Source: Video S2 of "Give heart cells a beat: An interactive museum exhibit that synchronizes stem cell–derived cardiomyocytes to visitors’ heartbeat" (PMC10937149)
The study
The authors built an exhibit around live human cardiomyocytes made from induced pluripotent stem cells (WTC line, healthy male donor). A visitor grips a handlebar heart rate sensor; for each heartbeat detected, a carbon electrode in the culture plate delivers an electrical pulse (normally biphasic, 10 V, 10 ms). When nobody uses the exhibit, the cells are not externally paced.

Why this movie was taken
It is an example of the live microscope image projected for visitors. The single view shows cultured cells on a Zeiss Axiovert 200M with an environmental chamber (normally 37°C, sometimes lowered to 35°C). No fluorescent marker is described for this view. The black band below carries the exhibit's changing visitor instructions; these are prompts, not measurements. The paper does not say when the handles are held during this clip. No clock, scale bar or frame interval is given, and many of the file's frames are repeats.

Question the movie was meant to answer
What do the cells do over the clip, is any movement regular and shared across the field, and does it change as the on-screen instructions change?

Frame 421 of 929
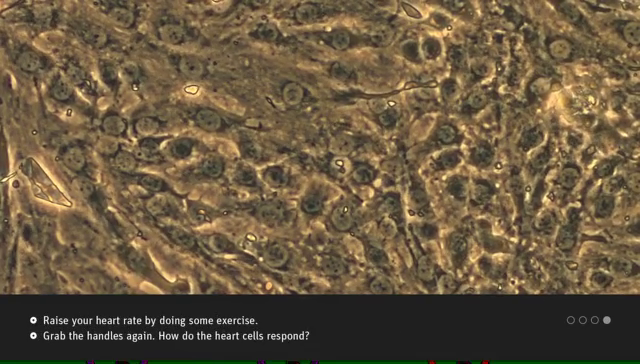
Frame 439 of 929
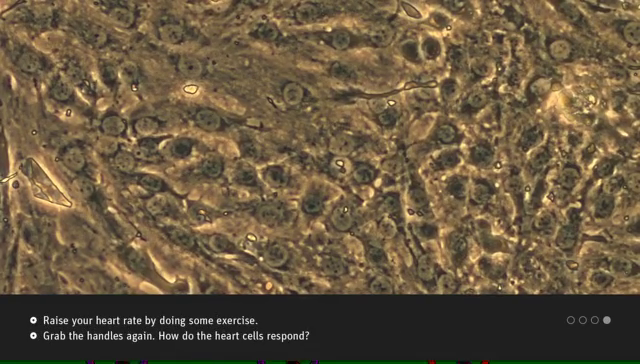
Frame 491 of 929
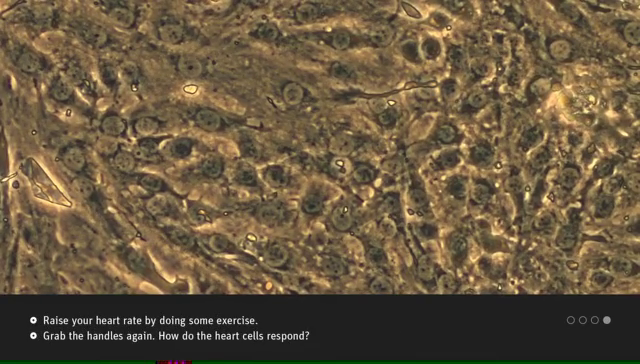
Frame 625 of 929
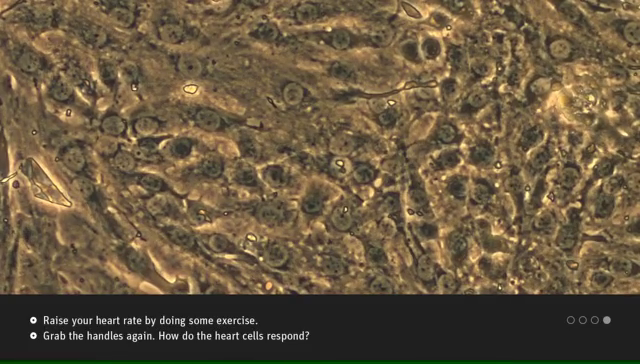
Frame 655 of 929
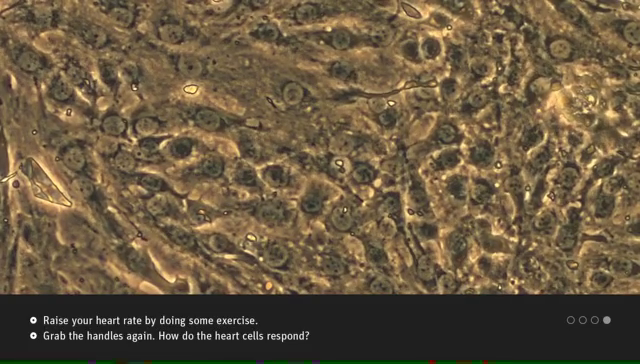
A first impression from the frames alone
The beat slows in gradual ramps and then recovers more quickly, a slow modulation of rhythm. Seen: from the start times in the notes, intervals under the second prompt run approximately 24, 27, 29, 33, 31, 34, then drop to 29, 27, 28, 27, then climb again 30, 32, 34, 34, 35, then drop to 27 and 25. The scatter is therefore not random in appearance: the long cycles cluster near 597 and 873, about nine beats apart, with an earlier slow point near 271 to 305. Established: a human pulse waxes and wanes slowly through autonomic and respiratory control, and spontaneous pacemaking in stem-cell myocytes also drifts and correlates from beat to beat. Inference: if the electrode was capturing the sheet, this could be the visitor's heart rate variability written into the cells, which is a better clue to pacing than the average rate. A drifting pacemaker group fits equally well. Two ramps are few, and unevenly repeated frames blur each interval by a few frames.

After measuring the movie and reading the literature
Heart-cell beats slow and speed in waves
In the second half of one clip, a sheet of human heart cells lengthens and shortens its beat-to-beat interval in about two slow waves, but stalls in the video blur the timing and nothing shows whether a visitor's pulse or the cells' own rhythm set it.

The cells contract as one sheet: 32 contractions, each found in all 12 image tiles, with interval series correlating 0.96-1.00 with the whole field. The tests that would decide the cause cannot be run: there are no camera timestamps, pulse log, handle record or unpaced recording, and Video S1's shots are too short.

The reader's numbers are right. From frame 419 the 17 intervals rise from 24 to 34 frames, fall to 27, climb to 35 and fall to 24. As measured, the order is not random: lag-1 correlation 0.43 (p = 0.015; 0.008 allowing for choice of window), with 78% of variance in a two-cycle wave. But that is two waves in one clip. The first prompt shows no such order, the whole-clip spectral peak is not significant, slow correlated noise could give the wave (p = 0.02-0.05), and the quicker recovery is not supported (p = 0.11).

The stalling feed is the main threat. Frozen time does not predict interval length, and three of the four longest intervals under the second prompt contain only 4 frozen frames. Yet if long stalls are inserted time, lag-1 can fall anywhere from 0.43 to -0.03, although the two-cycle peak stays largest in 15 of 16 combinations. Using relaxation as a clock gave mixed answers: stalls ending at 71, 431 and 703 look like real time ran on, while those at 863 and 895 look like a pause, and the first of these lies in the longest interval. Raw intervals predict next beat size across the clip (rho 0.44), but not significantly inside this stretch. The modulation is probable, not secure.

The cause is inference. Serial order cannot distinguish pulse from drift, because unpaced stem-cell heart aggregates show the same beat-to-beat correlation as human pulse records; the reader's claim that ramps are the better clue to pacing does not hold. Variability is larger than in spontaneous clusters (CV about 0.11 against 0.03), and one doubled interval is followed by the largest beat, suggesting a real pause. These lean toward a human pulse. Against that, the rate sits at the plates' stated 60 bpm spontaneous limit if playback is 30 frames per second, does not change with the prompt, and stalls may inflate the scatter.

The paper plots mean rates only; its supplementary figures add no timing. The nearest known result is PMC6403385. What remains new is one short interval series: modest interest, source undecided.

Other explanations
1) Spontaneous pacemaker drift, about 35%. FOR: unpaced hiPSC-CM aggregates have the same beat-to-beat correlation as human RR (median Pearson r 0.85 in both; PMC6403385), so serial order does not discriminate; rate near 60 bpm; no prompt effect. AGAINST: large short-term scatter and a doubled interval, though some aggregates are erratic (SD1/SD2 up to 0.98). 2) Playback or encoding stalls create or exaggerate the ramps, about 20%. FOR: 26 runs of three or more near-identical sampled frames; subtracting all 4 long stalls removes the lag-1 correlation; after the stalls ending at 863 and 895 the relaxation resumes at the level expected if no time had been lost (0.14 vs 0.17 predicted; 0.13 vs 0.13), and the first lies in the longest interval. AGAINST: after stalls ending at 71, 431 and 703 the image lands at or below the 10th percentile of normal steps, as if real time ran on; frozen time does not predict interval (rho 0.15, p = 0.43; prompt 2 rho 0.10, p = 0.69); intervals 34.0, 34.3 and 33.6 contain only 4 frozen frames; across the clip raw intervals predict next beat size (rho 0.44, p = 0.016) and stall-subtracted do not (0.17). That last check is weak in prompt 2 (rho 0.37, p = 0.14; step changes rho -0.01). 3) Intermittent capture or sensor timing error, about 5%: not excluded.

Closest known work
Nearest: PMC6403385 (opened, passages): spontaneous hiPSC-CM intervals have Poincare correlation and scaling like human RR; same kind of serial correlation, but unpaced aggregates and long field-potential records. PMC10937149 (source, opened): cells' mean rate follows the user's mean rate; no beat-to-beat comparison. PMC6773847 (opened, passages): spontaneous hiPSC-CM CV 0.030, about a quarter to a third of here. PMC6277503 (opened, passages): human RR and breathing oscillate at 0.1-0.15 Hz; no cells. PMC9301041 (opened, passages): respiratory sinus arrhythmia mechanism. PMC5106508 (search opening only): fractal beat variation in hiPSC-CMs. What is left as new: only the interval series of this one clip. Three searches for myocytes paced by a person's variable heartbeat found only the source paper.

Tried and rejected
Prompt effect on mean interval: none. Slow-ramp/quick-recovery asymmetry: p = 0.11. Frozen time explaining interval length: no association, but stall subtraction can remove the lag-1 order, so not dismissed. Relaxation as an internal clock for stalls: mixed result. Hidden beat in frozen 241-267: disfavoured. Beat size as clock inside prompt 2: not significant. Video S1 as control: shots too short.

